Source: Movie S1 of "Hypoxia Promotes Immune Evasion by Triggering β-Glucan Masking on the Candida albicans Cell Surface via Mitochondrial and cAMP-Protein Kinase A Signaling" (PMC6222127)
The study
The authors grow the fungal pathogen Candida albicans under normal or low oxygen, and test whether oxygen level changes the fungal cell wall and surface, which signalling pathways are involved, and how innate immune cells respond to the fungus.

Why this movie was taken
It is one of the normal-oxygen (normoxic) examples in a macrophage uptake assay, to be compared with movies of hypoxic yeast. Wild-type C. albicans (SC5314) was grown with aeration for 5 h, fixed with thimerosal (so the yeast are dead), then mixed at time 0 with live mouse bone marrow-derived macrophages (C57BL/6 mice) at 3 yeast per macrophage. Single grey panel, apparently transmitted light; no fluorescent marker is described for this movie. Imaged on a spinning disk microscope at about 1-min intervals; the clock at top right (h:min:s) runs from 00:00:00 to 01:56:27. No scale bar is visible. One of 12 normoxic movies (4 movies from each of 3 mice).

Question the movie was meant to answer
How do macrophages and fixed normoxic yeast interact over the first two hours, and to what extent, if any, are yeast taken up?

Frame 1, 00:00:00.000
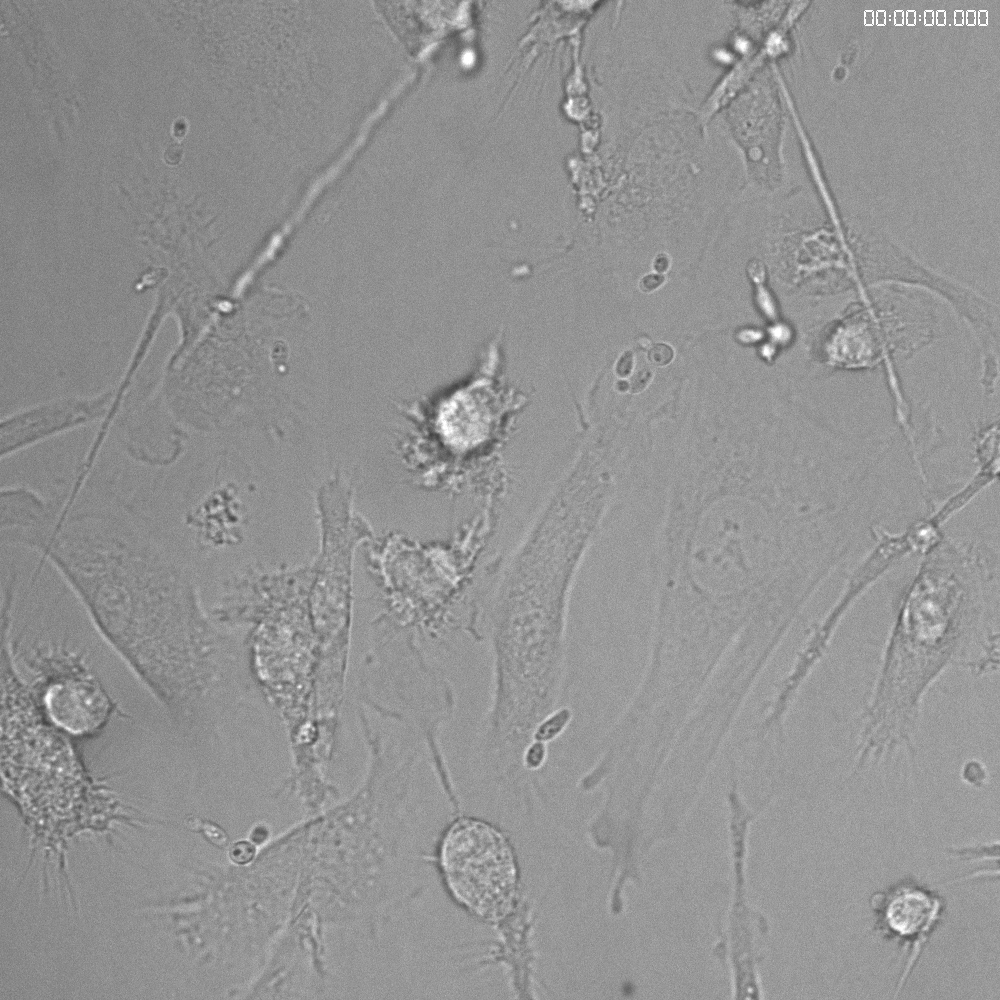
Live mouse macrophages share the dish with dead *Candida* yeast, so any capture must come from the macrophages: fixed yeast cannot grow, form hyphae or secrete new wall. In other work, macrophages bind fungal wall sugars through receptors such as Dectin-1 (β-glucan) and mannose-binding lectins. F-actin and PI3K lipids then build a membrane cup around the particle, which seals into a phagosome; Syk joins the cup but is reported not to be essential for Dectin-1 uptake in macrophages [PMC3694848]. Outer mannan can hide β-glucan, so wall organisation helps set the rate of uptake. This movie supplies the normal-oxygen case.

At time 0 the macrophages are adherent and varied: some are thinly spread, some drawn out with long, thin processes, others rounder and thicker with ruffles and fine spikes, probably actin-based filopodia that can probe their surroundings. The yeast are smooth ovals, often mother–bud pairs fixed in mid-division, and several lie free between cells. Others already sit close to macrophages, including a pair beside the lower end of the central elongated cell, a cluster near its upper end and a small group at the edge of a spread cell at lower left. None is clearly engulfed, although transmitted light cannot separate a yeast lying on a cell from one inside. The small round body in the granular cell's tail (close-up) could be a vacuole or a captured yeast.

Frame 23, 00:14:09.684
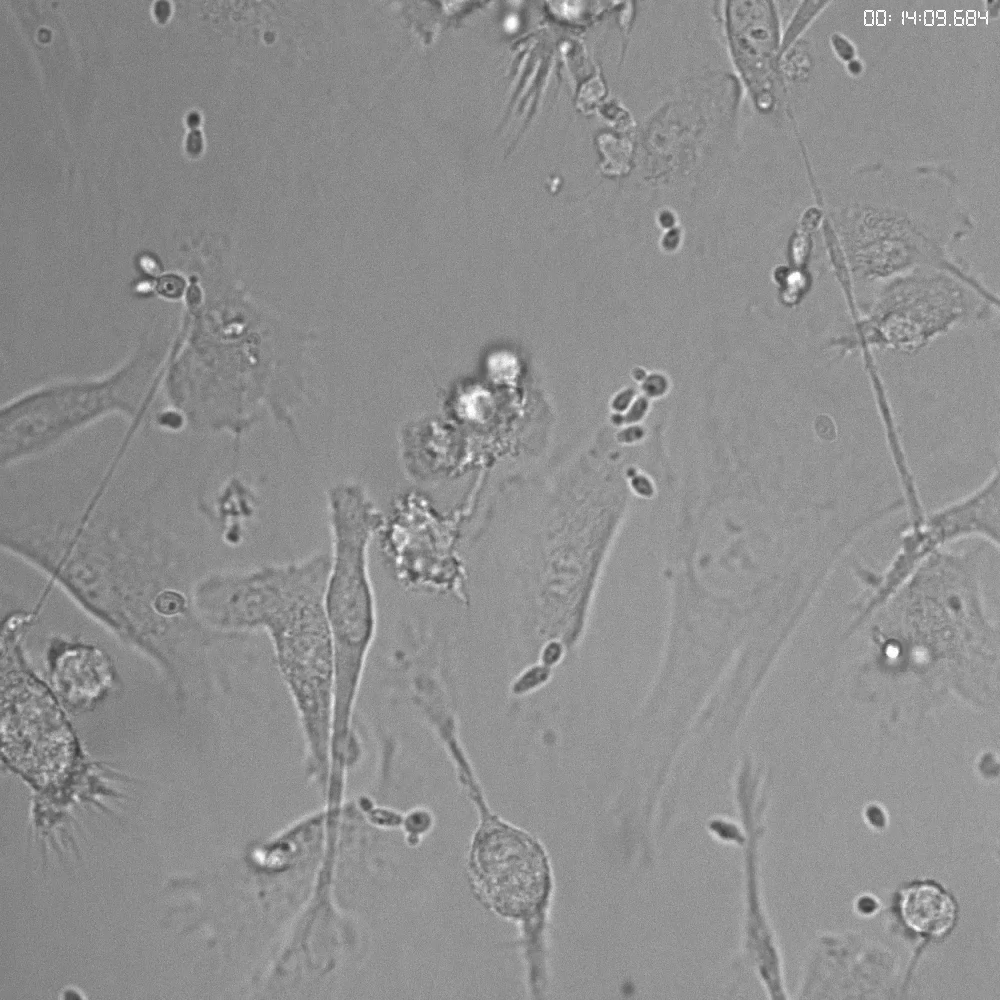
The system moves from first contact to first uptake: suspended yeast are still settling among the cells, while some macrophages already pull in those that touch them. The lower-left spread cell gives the clearest case. The chain that lay at its edge at time 0 is drawn under the margin from about 9 min, and by 14 min its leading yeast are dark bodies inside the lamella while the trailing end is still outside. An actin-driven phagocytic cup would produce this, although closure cannot be seen.

Other macrophages only hold yeast. The central elongated cell retracts its lower end, and the yeast pair there turns and travels with it, suggesting receptor-mediated binding. More yeast lie near its upper end, and a second chain is held at the lower-left cell's other edge. Two yeast over the spread cell at upper left shift toward its centre and one loses its crisp outline, so they may be entering. At lower right, a yeast moves until it meets a slender process; drift or an unseen filopodium could explain it.

The granular cell extends a broad lamella, probably by actin polymerisation, toward a yeast it has not captured. Its tail body is no longer evident there; a similar one beside the slender neighbour leaves its identity unresolved.

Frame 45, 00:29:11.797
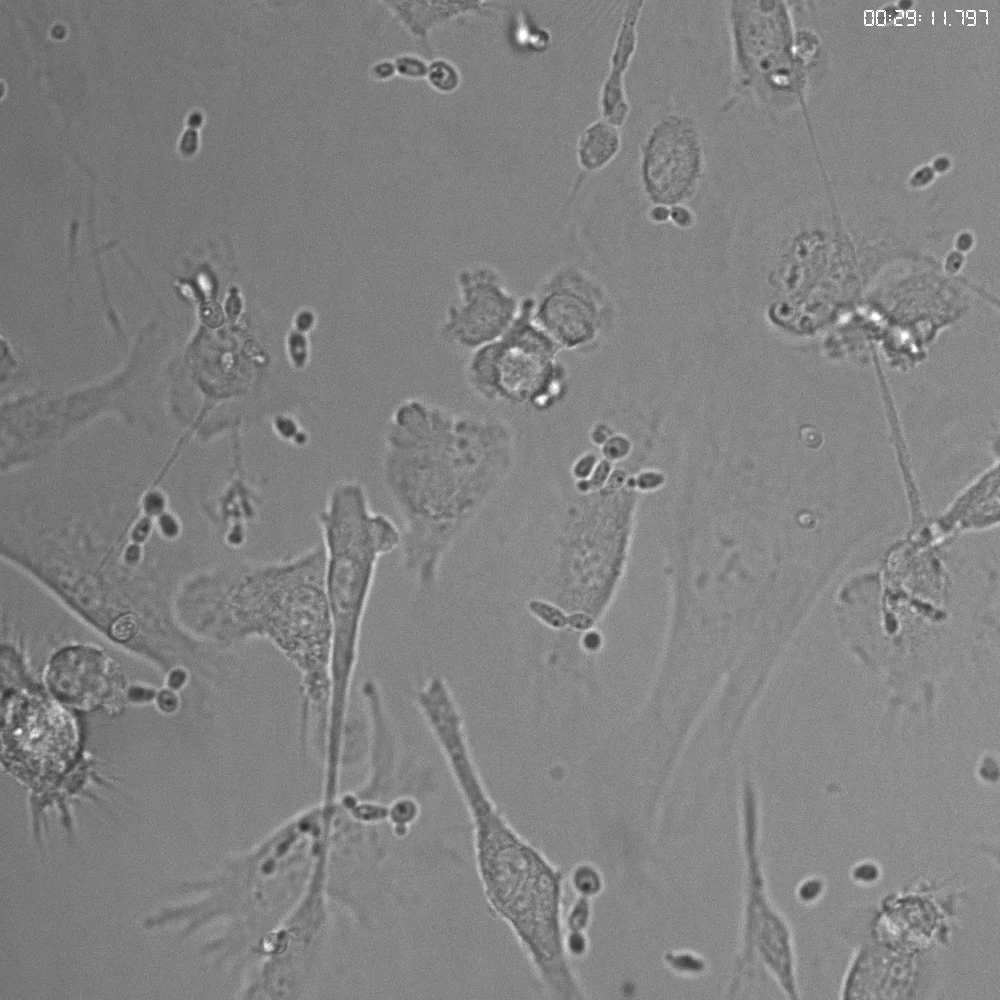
Capture becomes probable uptake in several macrophages within minutes of contact. The lower-left spread cell finishes drawing in its chain by about 17 min; the yeast keep their shape as dark bodies inside the lamella. At far right, a chain lands on a spread cell at about 14 min, is still sharply outlined at 19 min, and by 25 min lies as dark ovals inside it. At upper right, a ruffled macrophage reaches the chain beside the long process at about 21 min and covers it by 26–29 min. In other work, macrophages took 4–7 min on average to engulf *C. albicans* once bound [PMC3305454], so these speeds fit phagocytosis, though closure cannot be seen.

Elsewhere binding dominates. The upper-right cell's neighbour grips a second chain from about 19 min. The central elongated cell shortens, and the yeast at both ends follow but stay outside. The two yeast on the upper-left cell sharpen again at 21 min before turning refractile as it contracts, so surface binding remains possible there. A thin strand from this cell now reaches a yeast chain over the left-hand spread cell.

In the close-up, a rounded, ruffled macrophage flattens between about 17 and 23 min, probably through actin-driven lamella growth; no yeast contact triggers it. The yeast at the slender process has drifted away, so that contact was transient.

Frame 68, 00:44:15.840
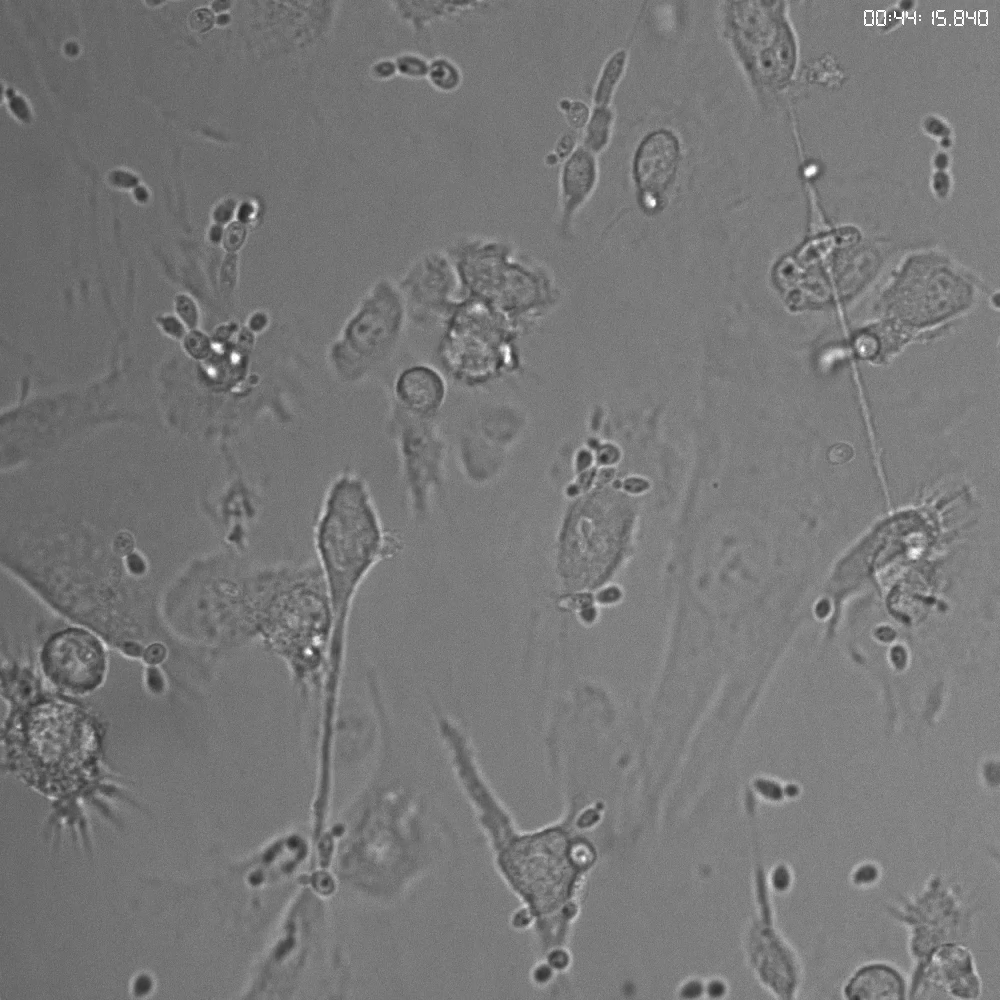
Macrophages consolidate their captures by contracting around yeast while gathering more at their surfaces. At upper right, the spread macrophage draws into a compact body whose margin passes outside four sharply bordered yeast that keep their order, as expected of enclosed cargo. The far-right cell shortens with its rows of dark yeast still inside, and the lower-left cell keeps its chain while its narrow process takes in another yeast pair, which touches at about 25 min and has become dark bodies within it by 37 min. Together these make phagocytosis likely in at least three cells, although a yeast pressed under a thin lamella could look similar.

Recruitment is uneven. The second chain at upper right reappears at 35 min hanging from the neighbour by one end, so that cell held it without enclosing it. The upper-left cell collects a crown of yeast around its refractile centre, and the lower spindle cell shortens and broadens as yeast gather along its margin. In the close-up, a pair lands on the granular cell's lamella at about 32 min and fades as it is drawn inward by 41 min; another reaches the rear and ends as refractile bodies over it. Both suggest capture, not proven entry.

The central cell still holds yeast outside at both ends, so binding can outlast 30 minutes without obvious uptake.

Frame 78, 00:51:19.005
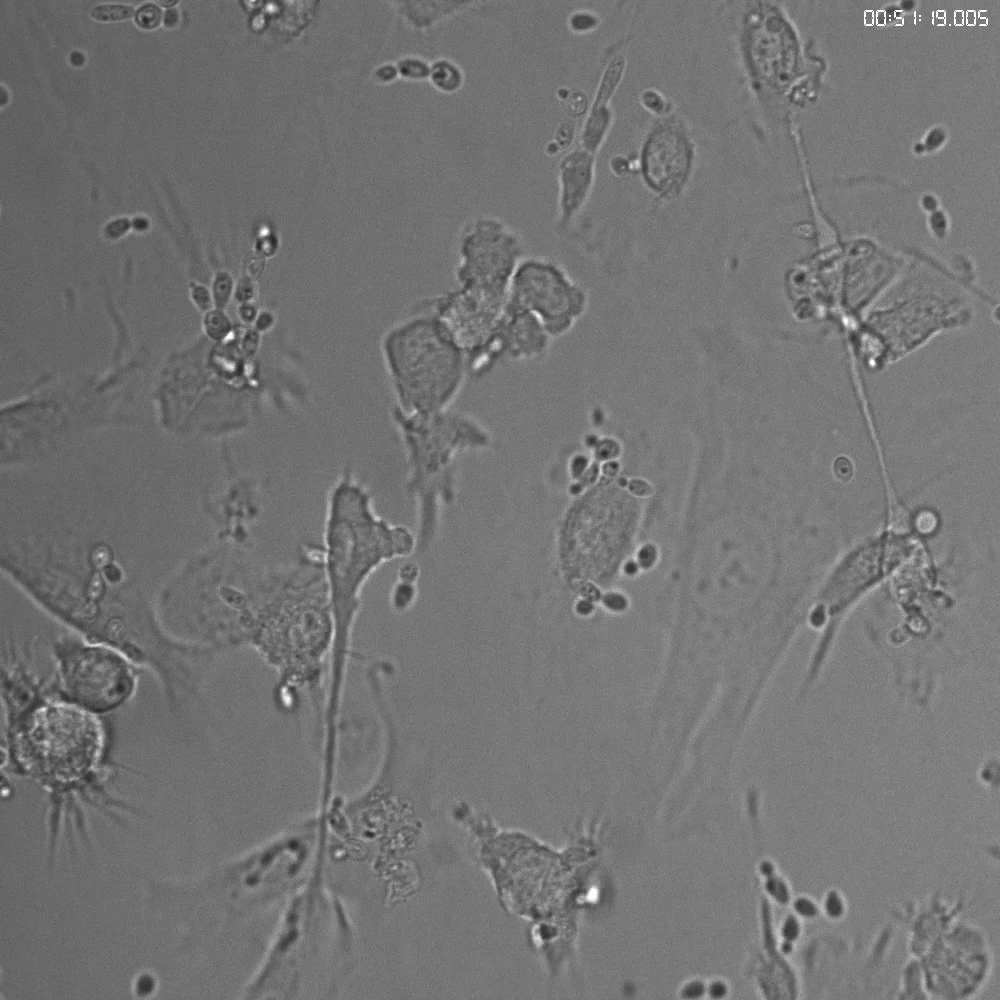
The macrophages keep the yeast they have enclosed but handle the rest mainly by surface binding. The upper-right and lower-left cells still contain dark yeast-shaped bodies. The lower spindle cell retracts its long arm, probably by actomyosin contraction, and becomes compact and ruffled; its ruffled lower edge overlaps yeast there at 51 min, but a dark yeast still sits at the margin, so this is weak evidence of entry.

In the close-up, the thin strand that has tied the crowned cell to the yeast chain on the left-hand spread cell since about 29 min slackens at 47 min and is lost by 49 min without hauling the chain in. It could be a retraction fibre or a membrane tether. Another yeast chain nevertheless joins the crown.

On the granular cell's lamella, the pair that had faded by 41 min is crisp again in almost the same place by 47 min, and its rear refractile pair now projects beyond the margin, so both earlier captures look more like surface binding than entry. The slender neighbour's side lobe began before nearby yeast arrived, so they did not trigger it; one yeast touches its opposite margin by 49 min and stays. The central cell still holds yeast outside.

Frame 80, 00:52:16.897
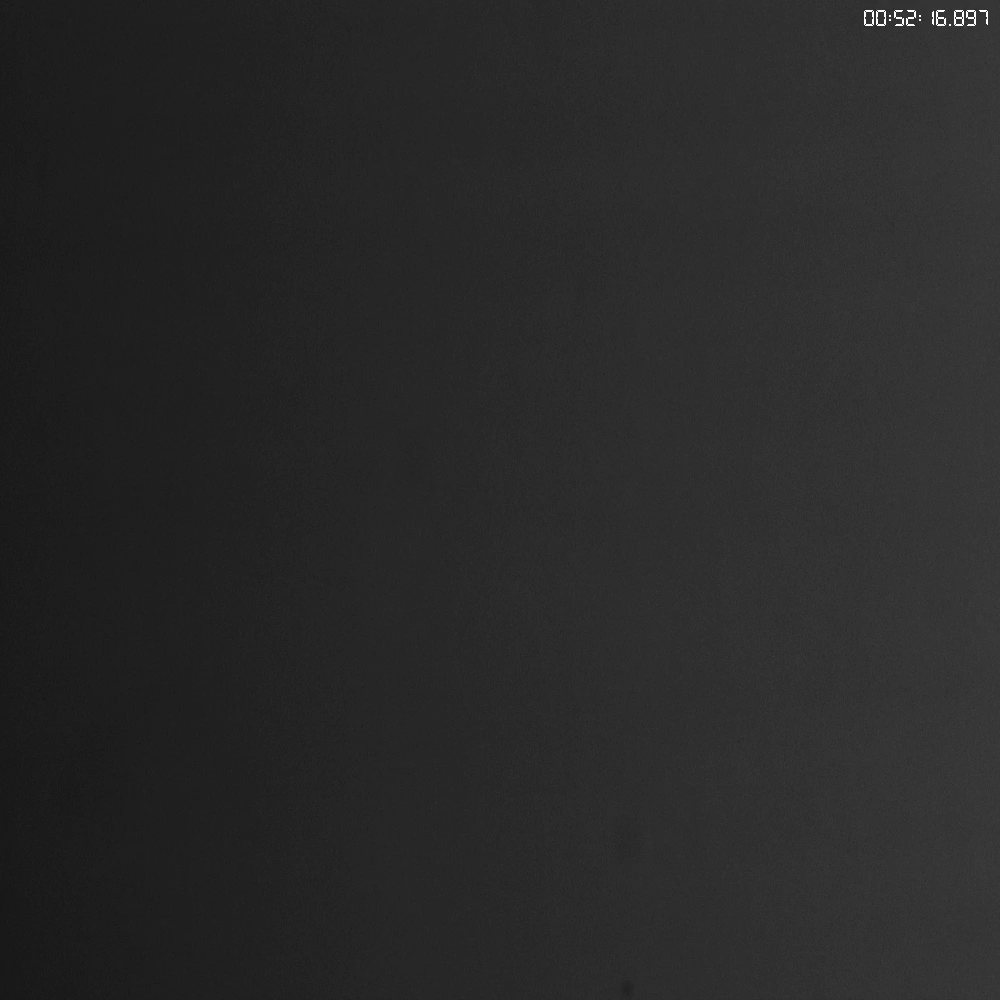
The macrophages and yeast cannot be followed at this time point: within one interval of about a minute, every cell, every yeast and the clear medium between them go dark together. This is a loss of transmitted light, not a cell response. Dying or detaching macrophages would leave remnants and a bright background, and the fixed yeast, with their rigid walls, would still be visible.

The frame therefore neither supports nor weakens any of the uptake candidates. The last readable state, at 51 min, still stands: yeast-like bodies lie within the outlines of the upper-right and lower-left cells, while the crowned, central and lower spindle cells hold yeast at their surfaces. The macrophages are probably still moving and pulling on their captures. When the light returns, a yeast that has changed position across this gap should not be scored as engulfed unless its path can be traced.

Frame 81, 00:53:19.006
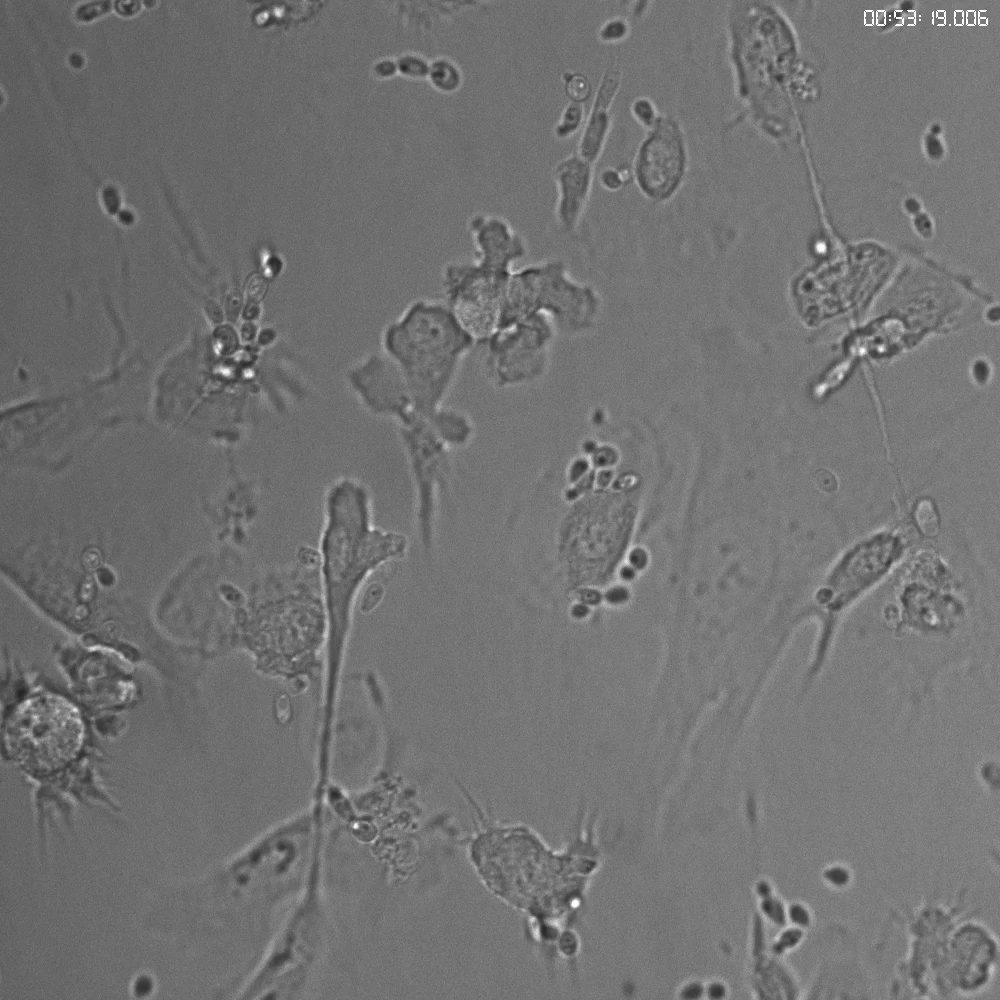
The macrophages return alive and in recognisable positions, so the dark interval was a loss of illumination and not a cell response. There is no sign of mass detachment or lysis. The crowned cell keeps its cluster of yeast chains, many projecting beyond its body. The central cell still carries separate groups outside both ends, showing that binding can persist past 50 minutes without visible engulfment. In the close-up, a yeast pair remains on the granular cell's lamella, another still projects from its rear, and the slender neighbour keeps its side lobe.

The upper-right macrophage still has oval bodies within its outline, and the lower-left cell keeps its row of dark yeast, so both remain strong phagocytosis candidates. The compact lower spindle cell has at least two yeast protruding sharply from its lower margin, so binding, not entry, is the safer reading there. Its fine spikes may be retraction fibres or filopodia. Movements within the gap cannot be reconstructed, and no new engulfment can be assigned to it.

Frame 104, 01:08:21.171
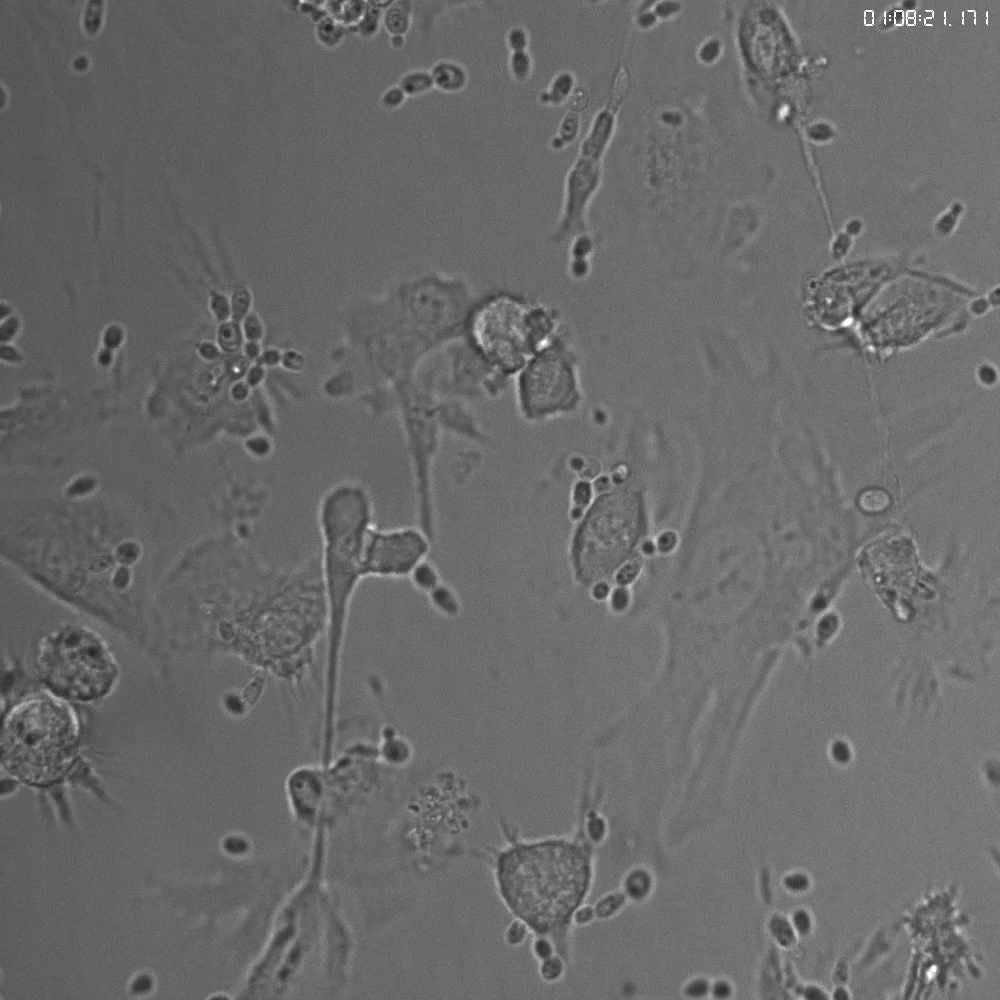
A further macrophage probably engulfs yeast while others reshape around theirs. In the close-up, the small ruffled macrophage above the spiny cell carries several yeast along its upper edge, throws ruffles over them at about 61–62 min, and by 63 min is round with dark, yeast-sized inclusions that persist to 68 min. Their appearance just as the yeast vanish favours uptake, although vacuoles are not excluded. The lower-left cell contracts the lamella around its enclosed row into a smooth, compact lobe, probably by actomyosin tension. Beside it, the inner yeast of the chain held outside since the first minutes lose their outline, while the outer one stays crisp, suggesting partial entry.

The slender neighbour enlarges its side lobe into a broad, rounded protrusion, probably by pressure and cortical actin remodelling. A yeast pair meets the lobe by 55 min and stays at its tip. The yeast bound at the opposite margin appears as a bright body over the cell's neck by 62 min. The granular cell withdraws its lamella between about 58 and 64 min, leaving the yeast pair at its margin, sharply outlined, so it was bound and not ingested.

The lower spindle cell becomes smooth and triangular, with yeast plainly outside. The crowned cell loses one chain around 57 min but keeps its rosette, so some binding is reversible. The upper-right cell remains compact around sharply bordered bodies.

